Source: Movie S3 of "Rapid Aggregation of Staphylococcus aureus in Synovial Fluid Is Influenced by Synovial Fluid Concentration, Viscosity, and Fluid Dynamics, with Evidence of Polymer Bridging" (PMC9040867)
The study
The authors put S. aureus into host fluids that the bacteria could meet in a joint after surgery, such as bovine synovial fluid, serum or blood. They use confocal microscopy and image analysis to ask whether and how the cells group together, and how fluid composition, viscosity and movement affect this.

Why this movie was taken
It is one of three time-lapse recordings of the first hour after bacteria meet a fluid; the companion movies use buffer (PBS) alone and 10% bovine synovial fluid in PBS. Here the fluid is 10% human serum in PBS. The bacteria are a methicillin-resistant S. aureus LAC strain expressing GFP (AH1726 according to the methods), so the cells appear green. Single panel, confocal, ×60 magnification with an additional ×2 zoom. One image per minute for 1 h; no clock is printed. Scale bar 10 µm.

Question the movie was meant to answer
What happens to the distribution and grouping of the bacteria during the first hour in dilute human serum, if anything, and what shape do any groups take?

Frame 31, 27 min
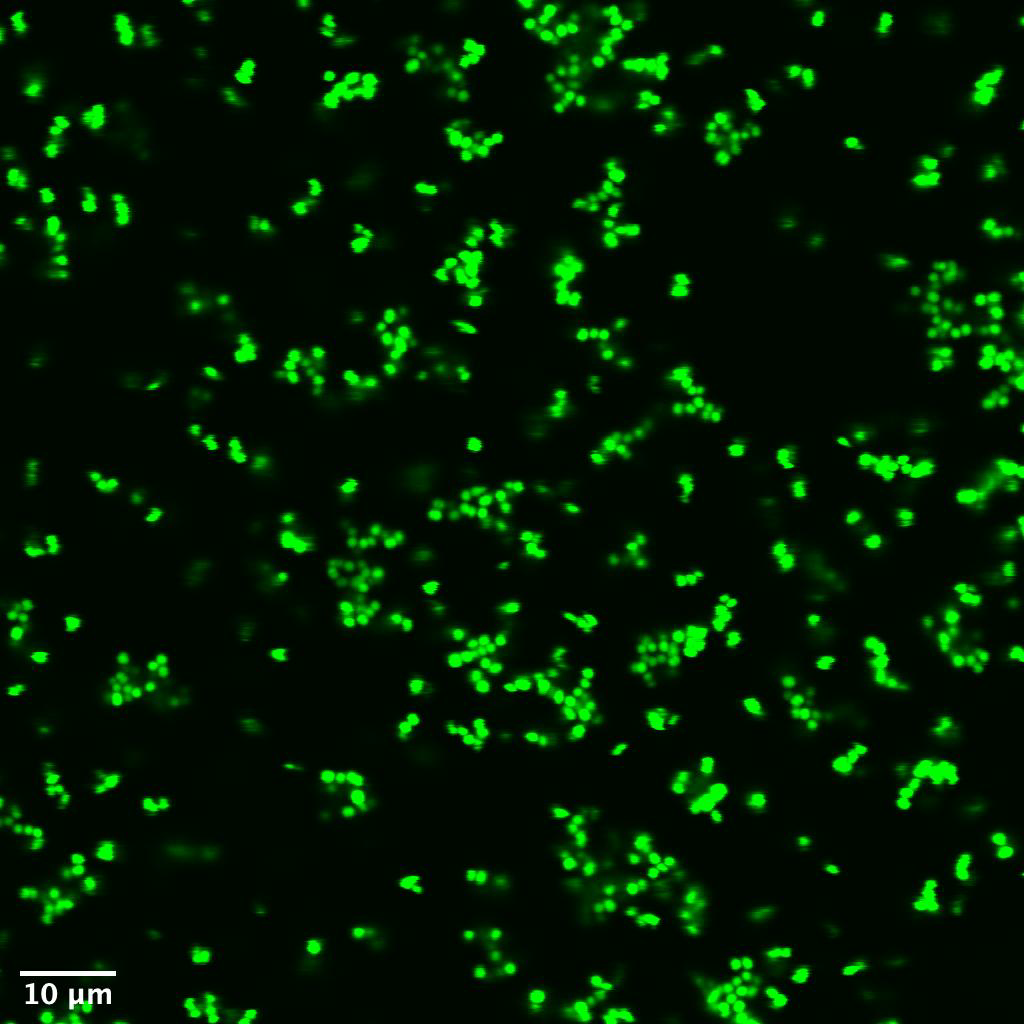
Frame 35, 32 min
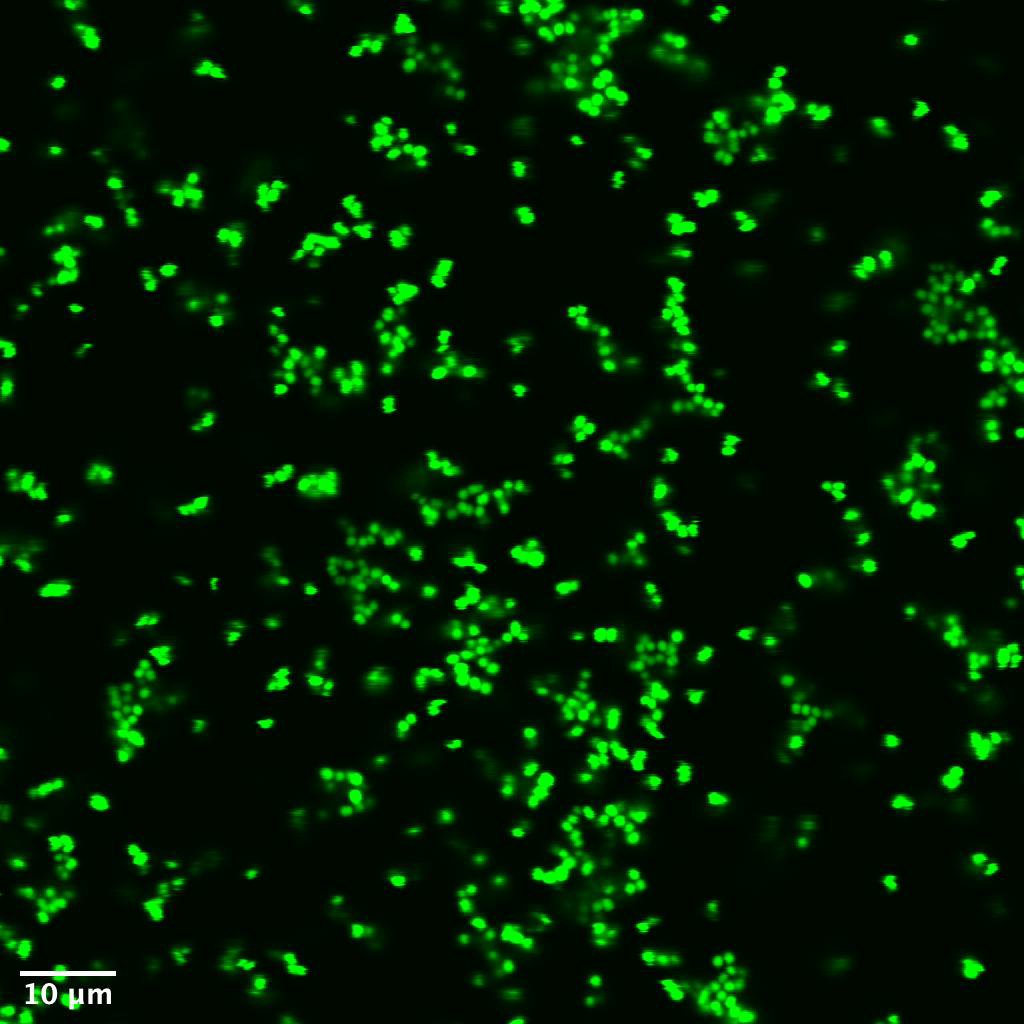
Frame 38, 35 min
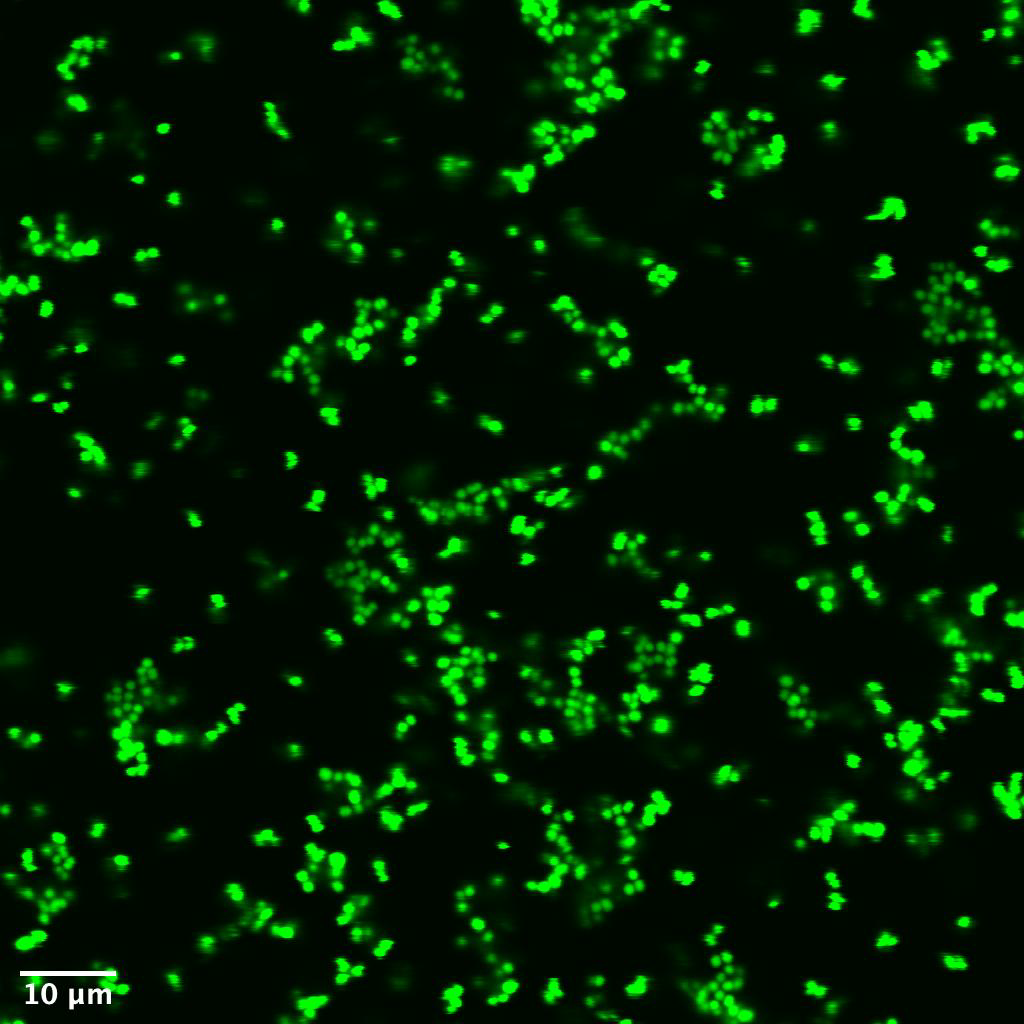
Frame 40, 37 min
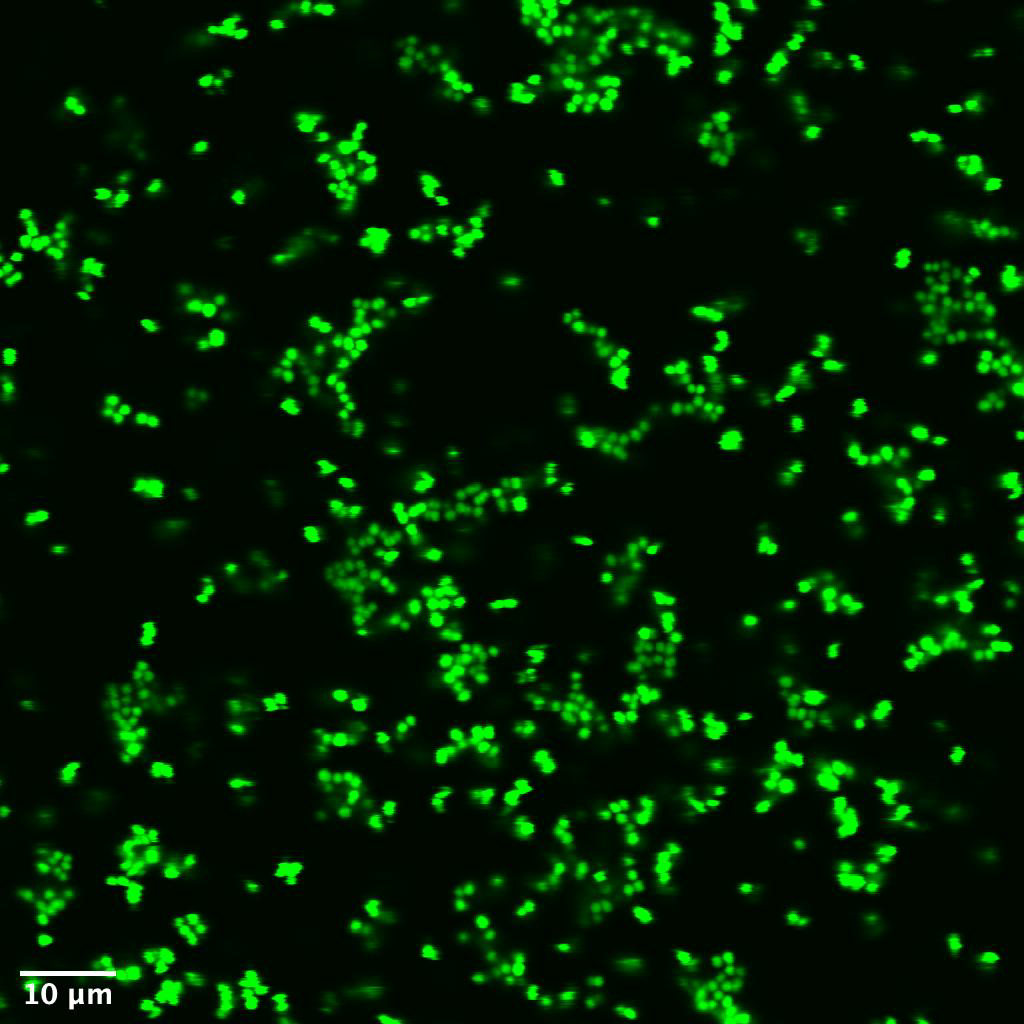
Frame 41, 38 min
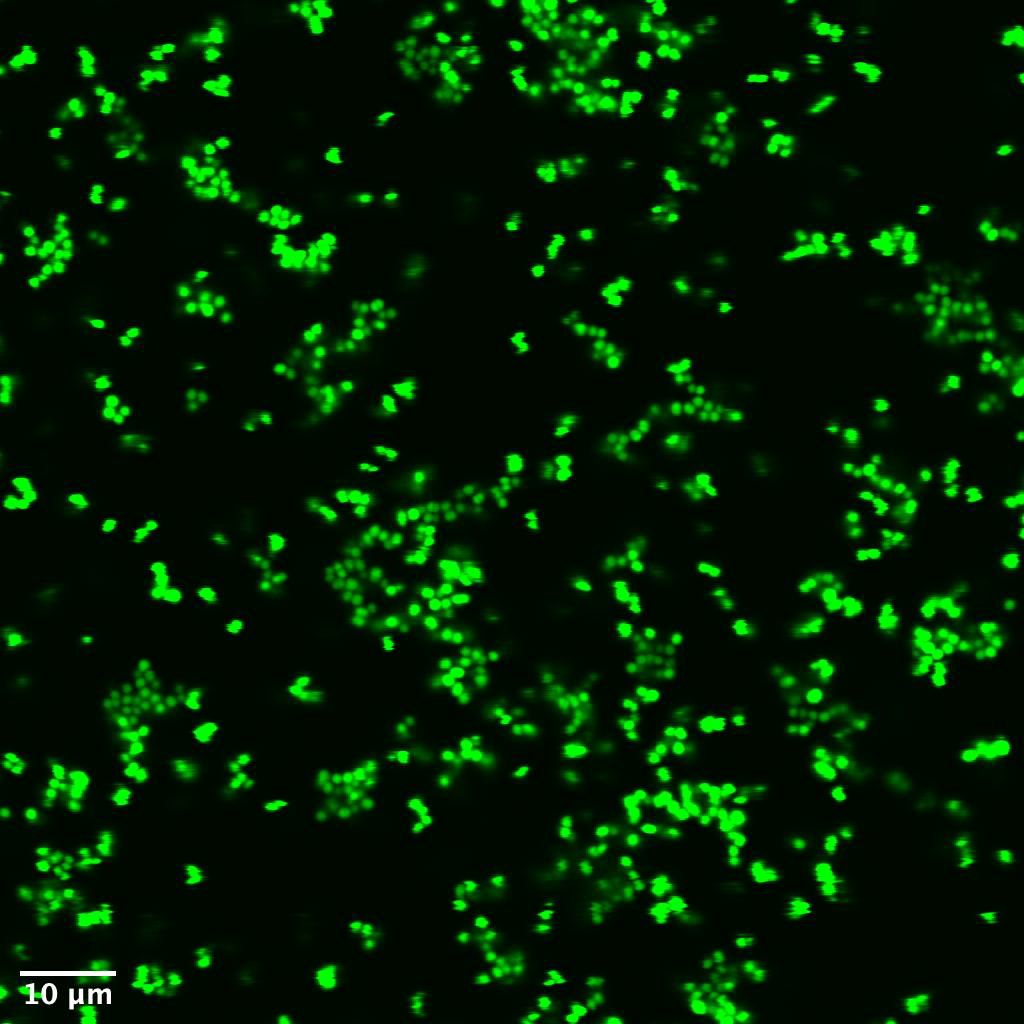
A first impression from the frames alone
A lost arm of the forked chain probably stayed tethered above the focal plane and came back down in the same place. The right arm is sharp from about 8 to 25 min. At 27 min only the left arm is sharp. A faint haze remains where the right arm lay in several frames from 27 to 37 min. A dim row of similar length and bend reappears there at 38 min and stays visible at 42 and 44 min. Its dimness fits old, bleached cells better than new bright arrivals. If they are the same cells, the arm swung into the fluid for about ten minutes, held by a retained contact, and then landed again. Some of the losses counted in the notes would then be out-of-plane tilting rather than broken bonds, so retention is underestimated and the groups are three-dimensional and hinged. A new dim chain landing in exactly this place is possible but less likely.

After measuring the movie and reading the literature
Vanishing bacterial arm is a focus jump
A chain of bacteria that seemed to lift off and land again most likely never moved: settled bacteria in every part of the picture blurred in the same frame and many came back sharp together, as happens when the microscope's focus shifts and returns.

What could not be tested comes first: there is no z-stack or focus log, so the cause and distance of any focus change are inferred.

In dilute serum, S. aureus settles on the glass in small branched groups. In one forked group the right arm is sharp to frame 29, a faint haze in frames 30-40, and back from frame 41 with the same bend and nearly the same bead positions. That observation holds. The first reader inferred that the arm lifted into the fluid on a retained contact and landed again.

The arm was not special. A separate pair nearby and the lower pair of the left part faded too, while other cells of the fork became sharp. I then took every spot outside the fork that had been settled in frames 25-29. Of 190, 53 lost sharpness, in 24 groups over all four quadrants. Thirty-eight of the 53 came back by frames 43-46. All 38 dropped at frame 30 or 31, and 25 rose at frames 41-43. Starting the same test elsewhere gave 0-8 returning spots, apart from frame 29, which overlaps the same step. Another 38 spots did the reverse, sharp only in the interval. Cells at one height blurring while cells at another sharpen is what a moved optical section produces; dozens of separate chains lifting in one frame is not a likely alternative.

Some counts do not fit neatly. Most settled spots, 137 of 190, were not lost; 15 lost spots did not return; 13 returners rose before frame 41. A small shift through groups of unequal height, with passing and departing cells, would give this, but I did not test it spot by spot. An early form of the mirror test also failed until transient arrivals were excluded.

The arm's dimness on return was temporary: by frame 46 it was at least as sharp as before, which argues against bleaching. Sudden losses of sharp settled cells also occur in PBS (149 of 643 spots at frame 28) and, more weakly, in synovial fluid (22 of 502 at frame 33), though a clear there-and-back cycle is seen only in the serum movie.

The paper uses this movie for general growth and branching and plots other images. Focus change in time-lapse imaging is well known. The finding is an imaging artefact. The first reader was right that some losses here are not broken bonds, but hinged, tethered arms are not shown.

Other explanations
(1) Arm swings up on a retained contact and lands again (first reader): about 2%. For: haze, same shape on return. Against: 38 other spots in 17 groups with the same drop, most with the same return, and cells that become sharp only in the interval. (2) Arm broke off and a new chain landed: under 1%; same bead positions and synchrony against it. (3) Fluid jolt lifting many settled groups together: about 2%. It predicts synchrony, but 137 of 190 spots stayed sharp and lost spots sit a median 31 px from retained ones, and each kept its lateral place. Movement of the dish in z is optically the same as a focus change and is counted in the main explanation. (4) Bleaching as the reason for the dim return: under 1%; the arm recovers to 128-135. (5) Spliced or repeated frames: under 1%; frame differences never fall to zero. A slight extra flexing of the arm during the focus shift cannot be excluded.

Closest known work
Nearest opened: PMC5943362, automated focus control; it states that thermal drift, uneven slide surfaces and cell motion in 3D make it hard to keep cells in focus in time-lapse. Same: focus changing during time-lapse. Differs: bright-field yeast. Left as new: nothing biological, only the identification of the step in this movie. PMC7164621 (opened): S. aureus in 10% BSF imaged at several time points on the same microscope model; no passage returned describes arms leaving the plane. PMC9040867 (source, opened): branched groups, no hinged arms. PMC8117011 and PMC8557890: search hits only, not opened.

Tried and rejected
Results against or not helpful: whole-field correlation between windows was too noisy, falling to 0.53 around frames 29-31 but showing no clear step at frame 41; a loose lost-spot count gave 28-64% at every step in this movie because of cell traffic. The step detector flags frame 30 (0.24-0.31) but barely frame 41 (0.08-0.09), since it measures losses, so the return rests on traces. The first mirror test, on one middle median, came out against the reading (median 0.01 at frames 30-31) because transient arrivals dominated; requiring persistence in both halves of the interval reversed it. Control windows in a check gave 17-26 returning spots late in the movie, and overlapping ones 48 and 60 against 61; the unbiased cohort replaces it. The detector also flags a step near frame 10 (0.44-0.45 of 45-49 spots), not followed up. A literature search for hinged bacterial aggregates found nothing relevant. A z-stack test is impossible with these files.

